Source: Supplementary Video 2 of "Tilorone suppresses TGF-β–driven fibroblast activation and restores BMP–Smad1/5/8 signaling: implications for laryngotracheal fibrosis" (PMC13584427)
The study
The authors test what tilorone, a synthetic small molecule, does to MRC-5 human fetal lung fibroblasts with or without the profibrotic factor TGF-β, as an in vitro model relevant to scarring of the larynx and trachea.

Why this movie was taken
It is one of four movies of a random migration assay (control, tilorone, TGF-β, both); this one is 20 nM tilorone without TGF-β. Cells were sparsely seeded in low-serum medium. The greyscale signal is Hoechst 33342, which stains nuclei. Nuclei were tracked by hand; the paper does not explain the coloured squares and dots, but they are probably the tracking marks and paths. Single panel, 20× objective, one image every 20 min for 18 h, played at 3 frames/s. Printed labels give blocks of hours (first '1 – 3 h', last '16 – 18 h'). No scale bar; the field is listed as 675 × 509, unit not given (probably µm).

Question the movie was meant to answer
How far, how fast and along what paths do individual fibroblasts move under tilorone alone?

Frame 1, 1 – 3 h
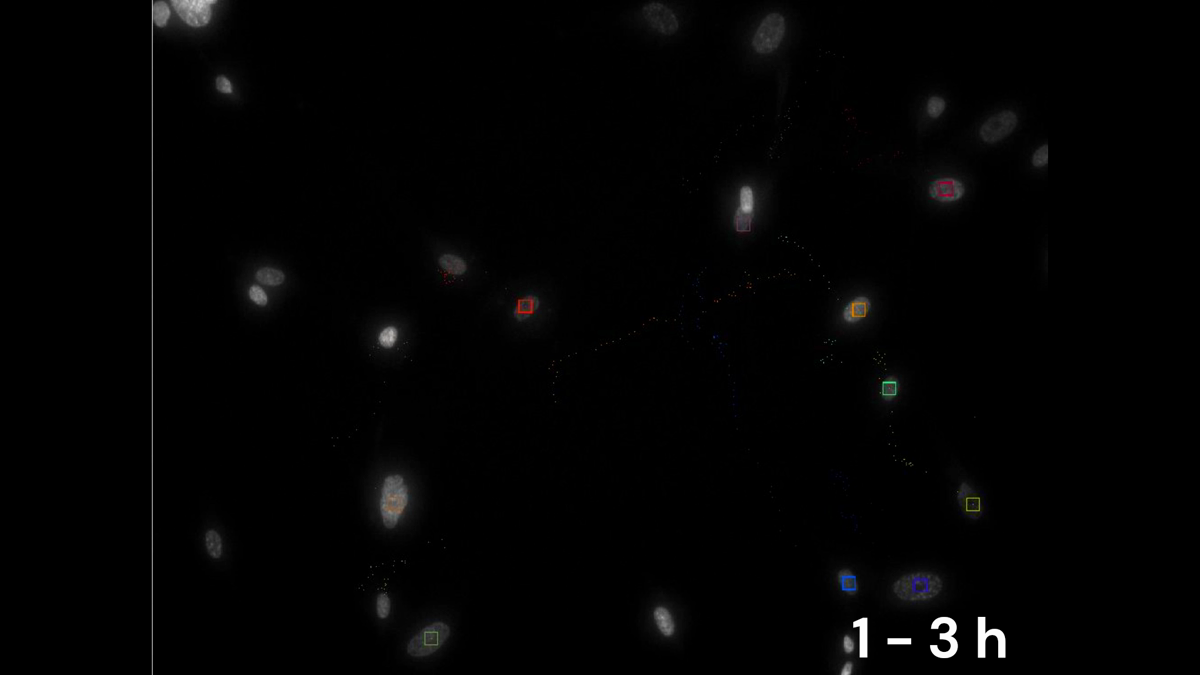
MRC-5 lung fibroblasts are crawling cells, seeded here so sparsely that most can wander with few contacts. In fibroblasts generally, actin polymerisation pushes out a leading edge, integrin adhesions grip the substrate, and myosin contraction pulls the rear and the nucleus forward. Hoechst binds DNA, so only the nucleus is reported: it stands in for the cell's position, while protrusions and adhesions stay unseen. The experiment asks how fast, how far and how persistently these cells move with 20 nM tilorone and no TGF-β, the signal that in other work drives fibroblasts toward contractile, matrix-producing myofibroblasts. Low serum weakens growth-factor stimulation, and any tilorone effect needs the control movie for comparison.

At the start, roughly two dozen nuclei are scattered as isolated ovals, with smooth outlines and speckled chromatin typical of interphase; I see no clear mitotic figure. Large, dim nuclei probably belong to flattened, well-spread cells, and small, bright ones to rounder cells or ones with more compact chromatin, though focus and DNA content also matter. A few nuclei touch or overlap, as neighbours in contact or recent daughters might. Dotted paths already extend far from the nuclei, so they probably show whole tracks drawn in advance; this frame alone does not demonstrate movement.

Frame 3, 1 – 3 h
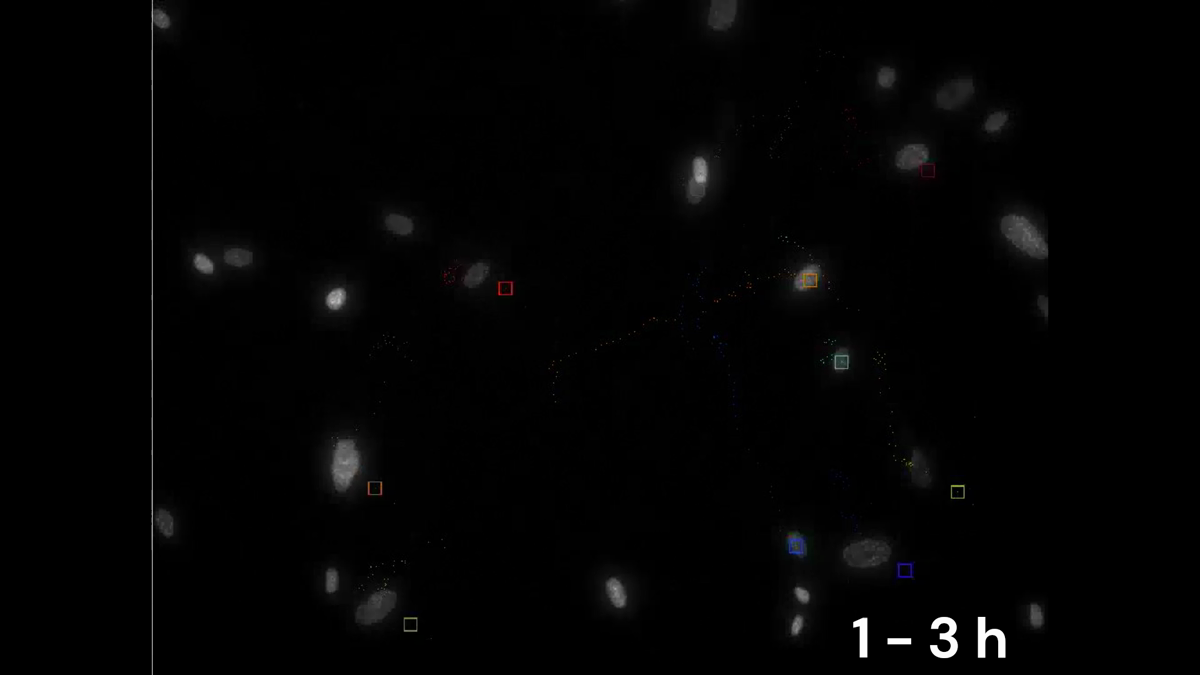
Most of the fibroblasts made little net progress: nearly every nucleus shifts by almost the same amount in the same direction, which is stage or field drift rather than coordinated crawling, because sparse, mostly separate cells would not keep step so exactly. Crawling shows only as movement relative to neighbours. By that measure, the touching pair near the left edge has come apart, mainly because the dimmer nucleus moved about half a nuclear length relative to the rest, so that contact was brief. One tracked nucleus toward the upper right and two small nuclei near the bottom also moved by a similar amount on their own. The overlapping pair in the upper centre stayed together.

Such uneven motility is usual in fibroblasts, probably because each cell polarises and releases its rear adhesions at its own time. Chromatin still looks interphase, with no division. Several tracking squares now sit off their nuclei, so path lengths are trustworthy only if drift was corrected.

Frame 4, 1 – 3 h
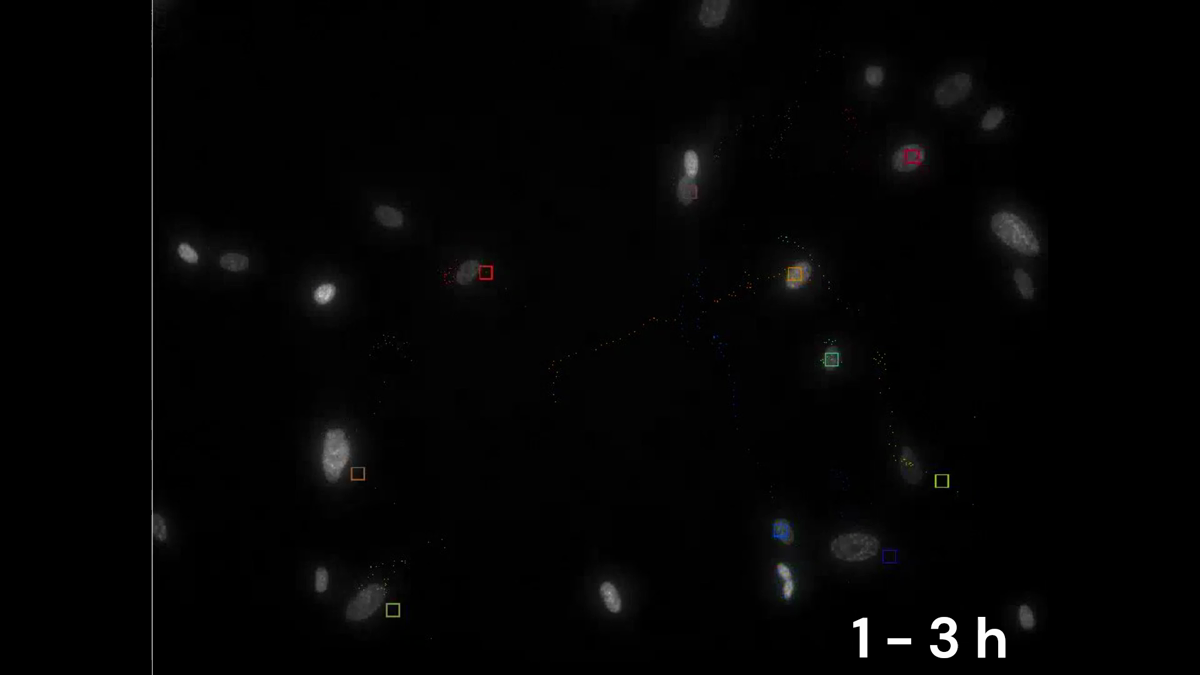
The fibroblasts still move unevenly: most nuclei again share a small shift, best read as continued field drift, while a few cells crawl beyond it. The clearest mover is the lower of the two small nuclei near the bottom. It has advanced by more than its own length, faster than its partner, so the two now lie end to end while both approach the tracked nucleus above. Their cells are probably pulling forward along a similar axis. Their matched small size would fit recent daughters, but no division was seen, and touching nuclei do not prove adhesion.

Contacts also loosen. The pair at the left edge keeps separating, and the upper-centre pair, which I had described as staying together, now overlaps less. Another nucleus has moved in from the right edge. Such brief encounters fit independent wandering, though drift contributes.

Chromatin remains interphase-like. Many tracking squares shift together by more than their nuclei, so they are poor evidence of cell speed here.

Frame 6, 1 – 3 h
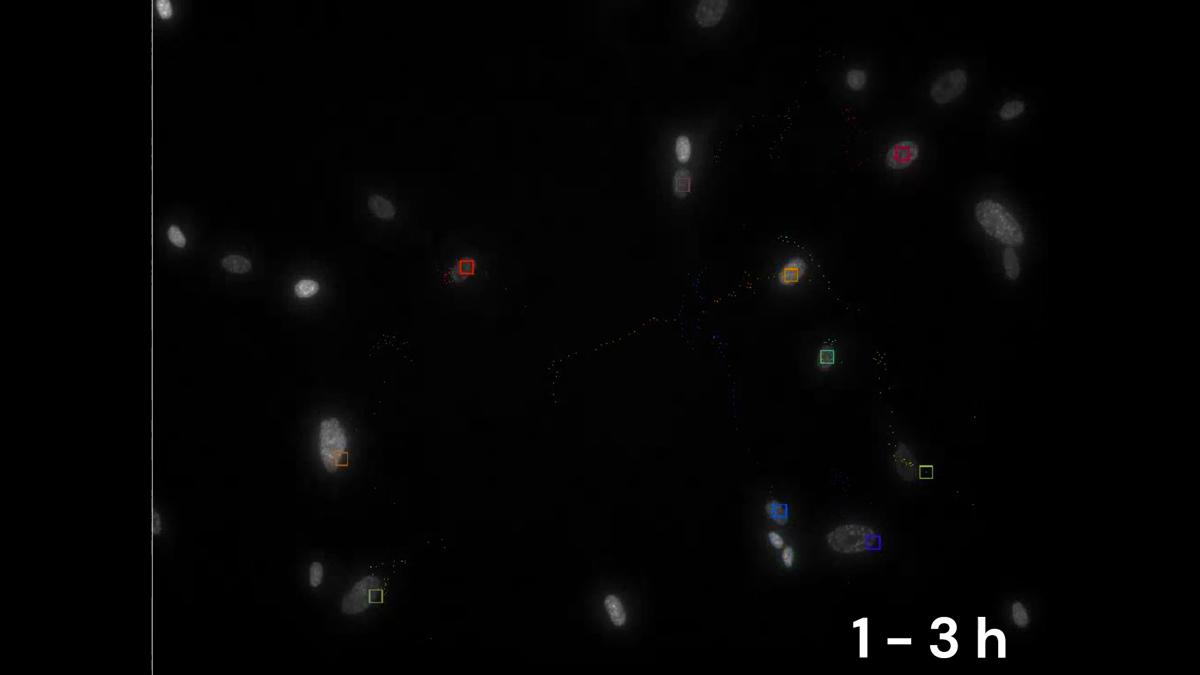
The fibroblasts are now crawling in clearly different directions, as expected if each cell chooses its own front without a shared cue. Against a small remaining common shift, one small nucleus at the upper right moves outward and turns while its neighbour travels the opposite way, and the isolated nucleus at bottom centre also moves against the common shift. The bright nucleus at left both advances and rotates, probably because its cell is repolarising and actin cables or microtubules are turning the nucleus.

The two small bottom nuclei make the largest advance, together by about a nuclear length, and close in on the tracked nucleus ahead. A narrow gap now separates them. Because they kept nearly equal pace, they may be recent sisters still coupled, or share one binucleate cell; Hoechst cannot distinguish these. The upper-centre pair has now separated, while the large and small nuclei at the right come into contact. No mitosis is visible.

Several tracking squares have moved back toward their nuclei, so their earlier offset was not a constant error.

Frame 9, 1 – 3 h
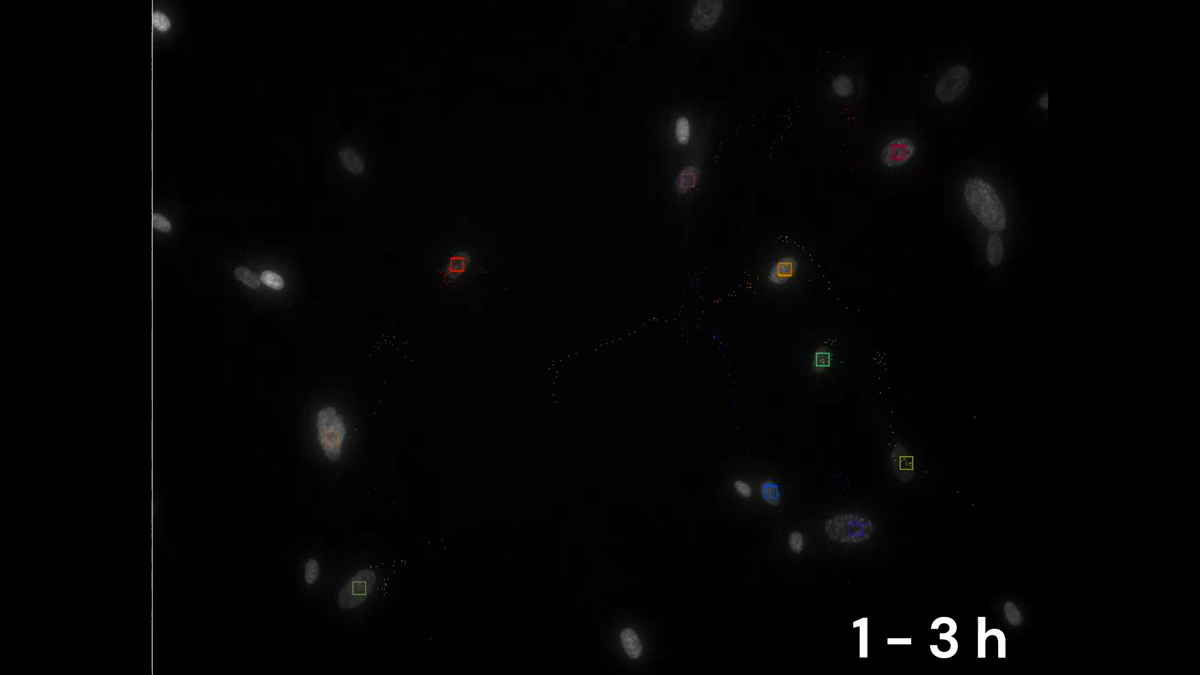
The two small bottom fibroblasts have parted, so each is now following its own front. The leading one moves about two to three of its nuclear lengths, passes the tracked nucleus and ends beside it, while its partner veers the other way and stays behind. This makes the single binucleate cell I suggested earlier very unlikely; separating sisters remain possible. The leader did not visibly turn back when it met the tracked cell. Contact often makes fibroblasts retract and repolarise, but membranes are unseen here, so I cannot tell whether these two touched.

At the left, the bright nucleus and its dim neighbour converge until they meet. The bright one swings into line with their shared axis, probably as its cell elongates toward the encounter. The untracked nucleus above them, the one at bottom centre and the one leaving at the right edge travel in different directions, well beyond the slight common drift. Several tracked nuclei barely move relative to that drift, so motility remains very uneven. No division is visible.

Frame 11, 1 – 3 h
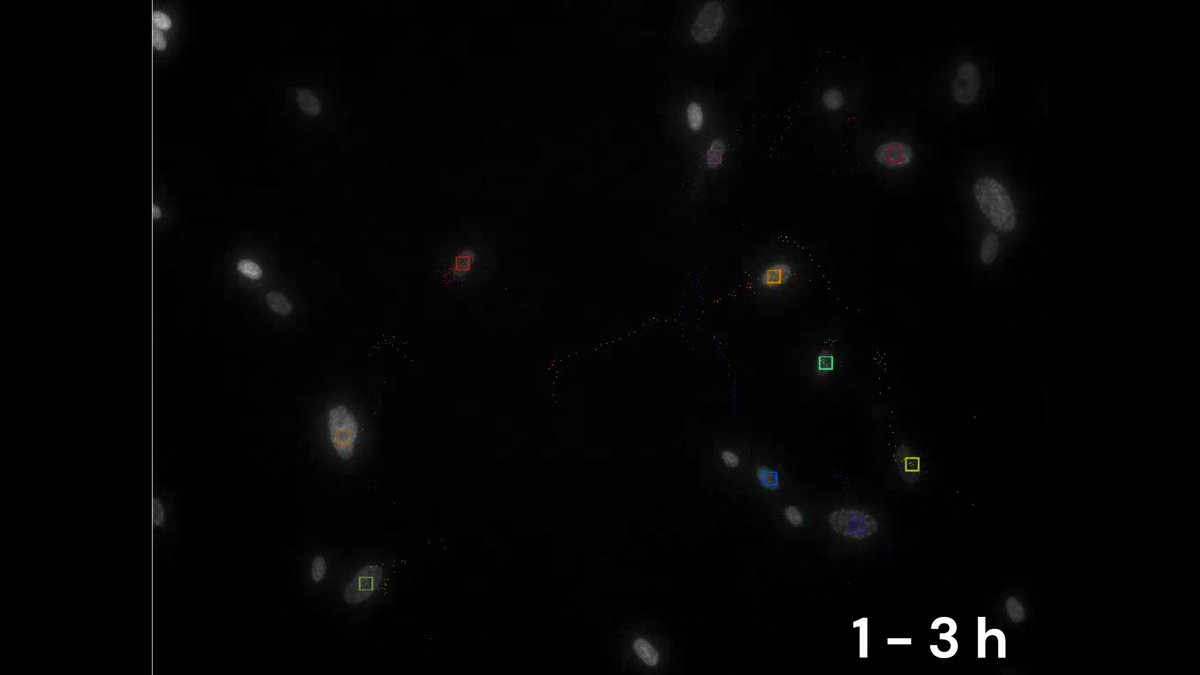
The two left-hand fibroblasts have passed one another, so their encounter neither stopped them nor joined them. The dim nucleus slides beneath the bright one, the two exchange sides, and a gap opens as they move in opposite directions. Their cells probably squeezed alongside or over each other while each kept its own front. That argues against a firm, lasting adhesion, though unseen membranes could still touch.

The untracked cell above them keeps its heading and covers about two nuclear lengths, the most persistent run here. At bottom centre, the small partner I described as veering away now follows its presumed sister and the tracked cell in the same direction, well beyond the slight common drift, so its detour was brief. In the upper-centre pair, both move along a similar line, the tracked one faster. Meanwhile, several large nuclei barely leave the drift.

A second bright nucleus appears beside the one at the upper-left edge. With no mitotic figure seen, it more likely crawled in than arose by division.

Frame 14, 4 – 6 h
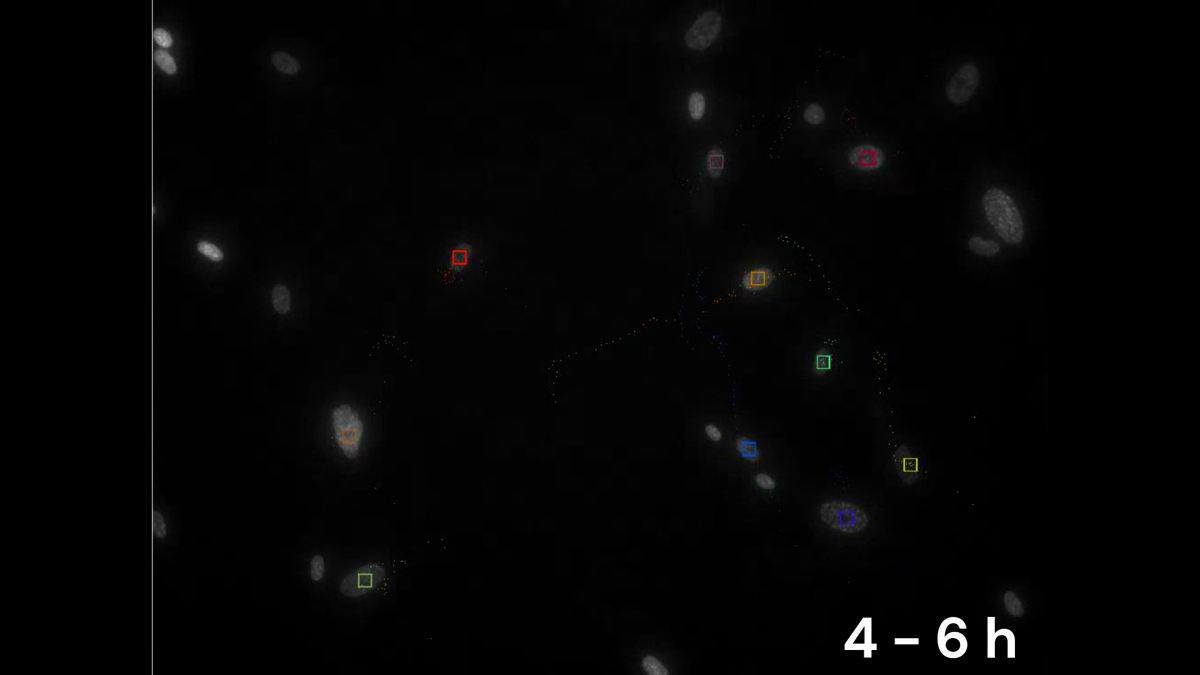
The fibroblasts now move with almost no common shift, since several nuclei stay nearly fixed, so this unevenness is genuine motility. The two small fibroblasts near the bottom and the tracked one between them advance in single file along the same line by about one to two lengths of the small nuclei, and the rear one closes its gap. Three matching headings suggest coupling, perhaps by contact or by following a shared matrix trail, but chance remains possible.

The two left-hand cells differ after passing. The bright nucleus runs on by one to two lengths and lies along its path, as in a polarised cell, while the dim one stalls and turns upright. At the right, the small nucleus beside the large one swings from upright to nearly horizontal with little net travel, probably because its cell is reorienting around its neighbour. The upper-left runner persists. The bright pair at that edge moves further into view, supporting entry by crawling. No mitosis is visible.

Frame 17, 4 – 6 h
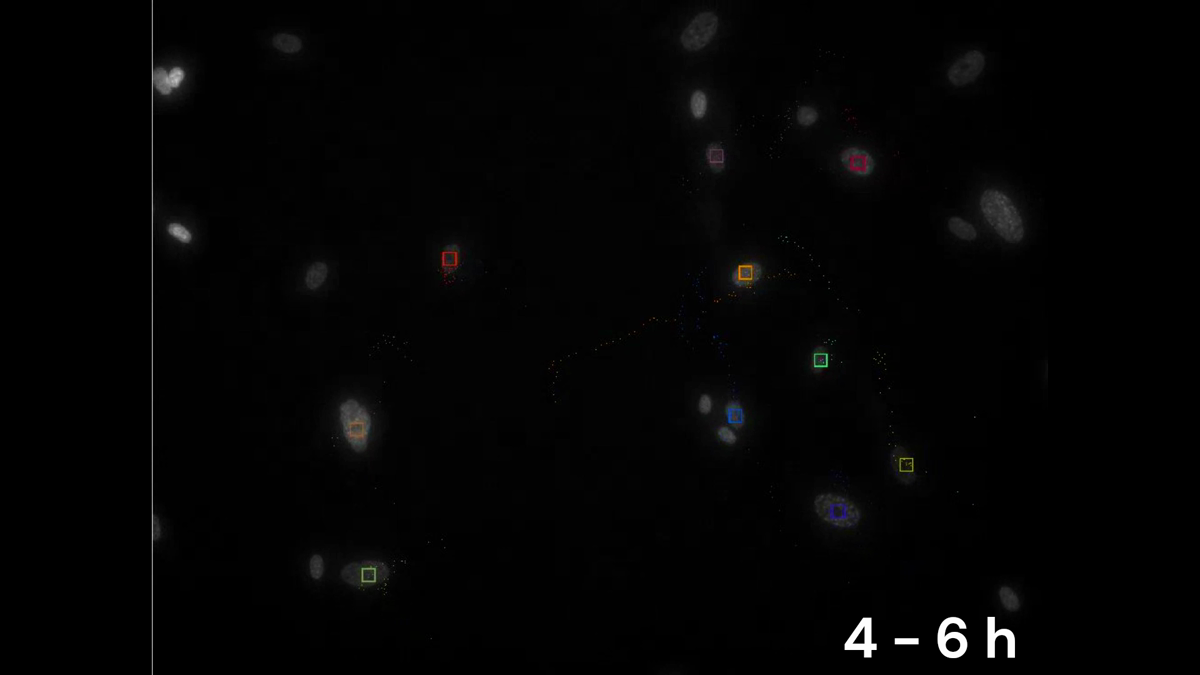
The three fibroblasts near the bottom stay coupled in direction but not in speed, and their single file bunches into a cluster. The rear one speeds up, covering two to three of its nuclear lengths until it lies against the tracked nucleus, while the front one advances least and turns upright. If the field is 675 µm wide, the rear cell averages roughly 1 µm/min. Contact or a shared matrix trail could keep them together, but Hoechst cannot separate these.

The dim left-hand fibroblast only paused after its encounter. It now moves about one nuclear length away from the bright cell, its nucleus tilting toward the new heading, probably because it built a fresh front. The bright cell keeps its opposite course. At the right, the small nucleus leaves the nearly stationary large one, so that contact was also temporary.

The bright upper-left pair instead swings from end to end to overlapping, which suggests closely associated cells or one binucleate cell. No mitosis is visible.

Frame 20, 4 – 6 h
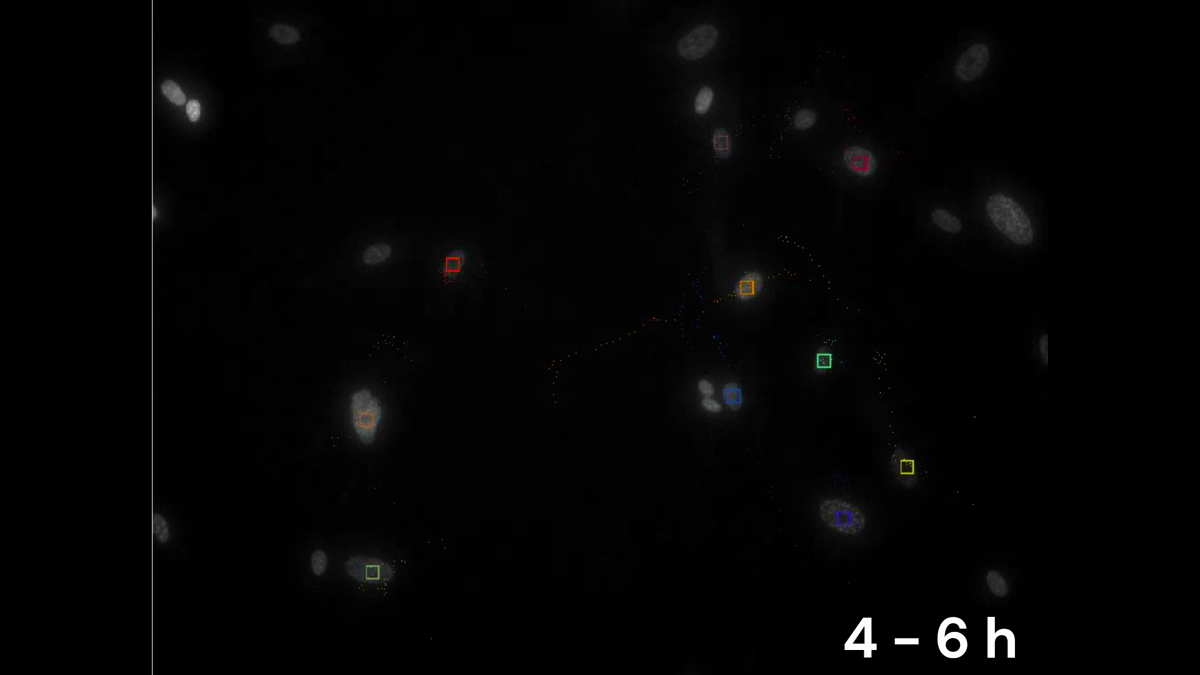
The left-hand pair has now fully disengaged. The dim fibroblast has committed to a new front: it sprints away by about two nuclear lengths, mostly in the first 20 min and then slower, while its nucleus swings from upright to nearly in line with its travel. That is about 1 µm/min, if the field is 675 µm wide, and fits renewed polarisation in which actin and microtubule forces align the nucleus. It now approaches the tracked cell ahead, which barely moves. The bright cell keeps its opposite course and is leaving the field.

In the cluster near the bottom, all three cells still advance the same way. The rear small cell slips past the tracked one and rejoins its presumed sister almost end to end, which favours continued coupling between those two, though a shared trail remains possible.

The bright upper-left pair moves farther into view and unfolds from overlap to end to end. The nuclei stay adjacent, so one binucleate cell remains possible. No mitosis is visible.

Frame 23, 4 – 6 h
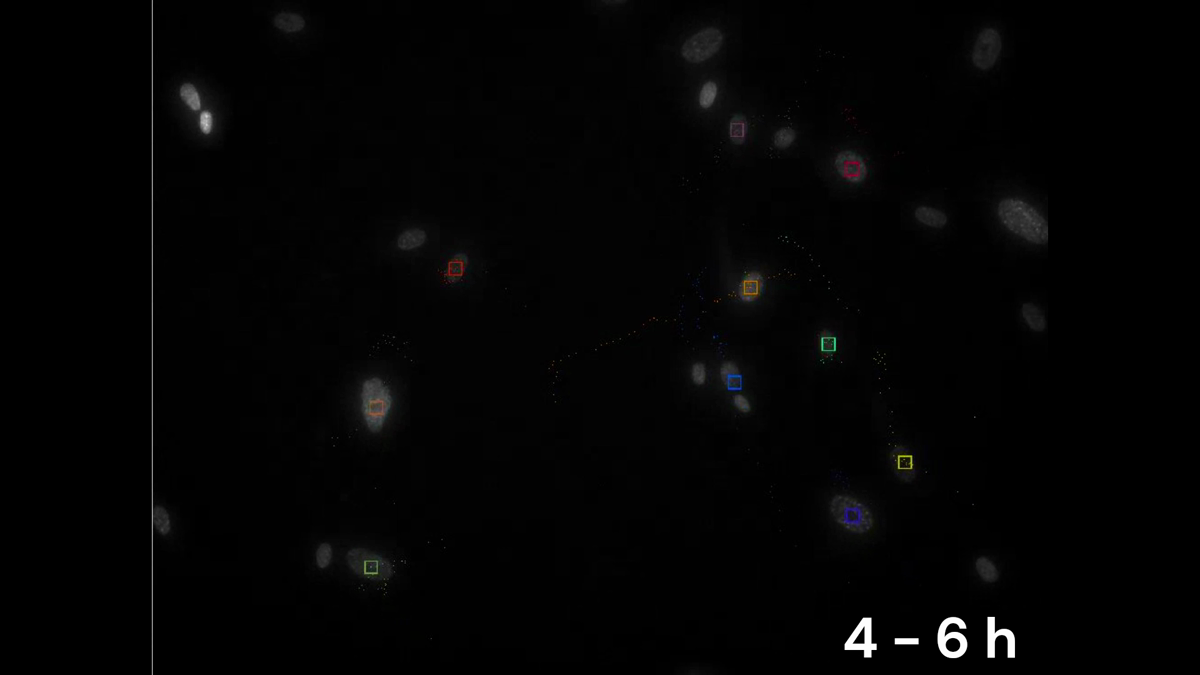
The tight company of the small sister-like fibroblasts near the bottom breaks up. One small nucleus crosses over the tracked nucleus within 20 min and emerges beyond it, while the other moves the opposite way, leaving the tracked cell between them. This weakens the continued coupling I favoured earlier: proximity evidently did not impose a common front, and the cells probably crawl over or under one another. During the overlap I cannot be sure which small nucleus is which.

The dim left-hand fibroblast keeps its heading for another nuclear length, its nucleus aligned with travel, but again slows in the second 20 min. It is nearing the almost stationary tracked cell, so unseen contact between protrusions could be slowing it, as could an ordinary protrusion cycle.

In the upper right, two nuclei converge, mainly because the untracked one speeds up late. The bright upper-left pair travels inward together while its axis steepens, still consistent with binucleation or tight coupling. No mitosis is visible.

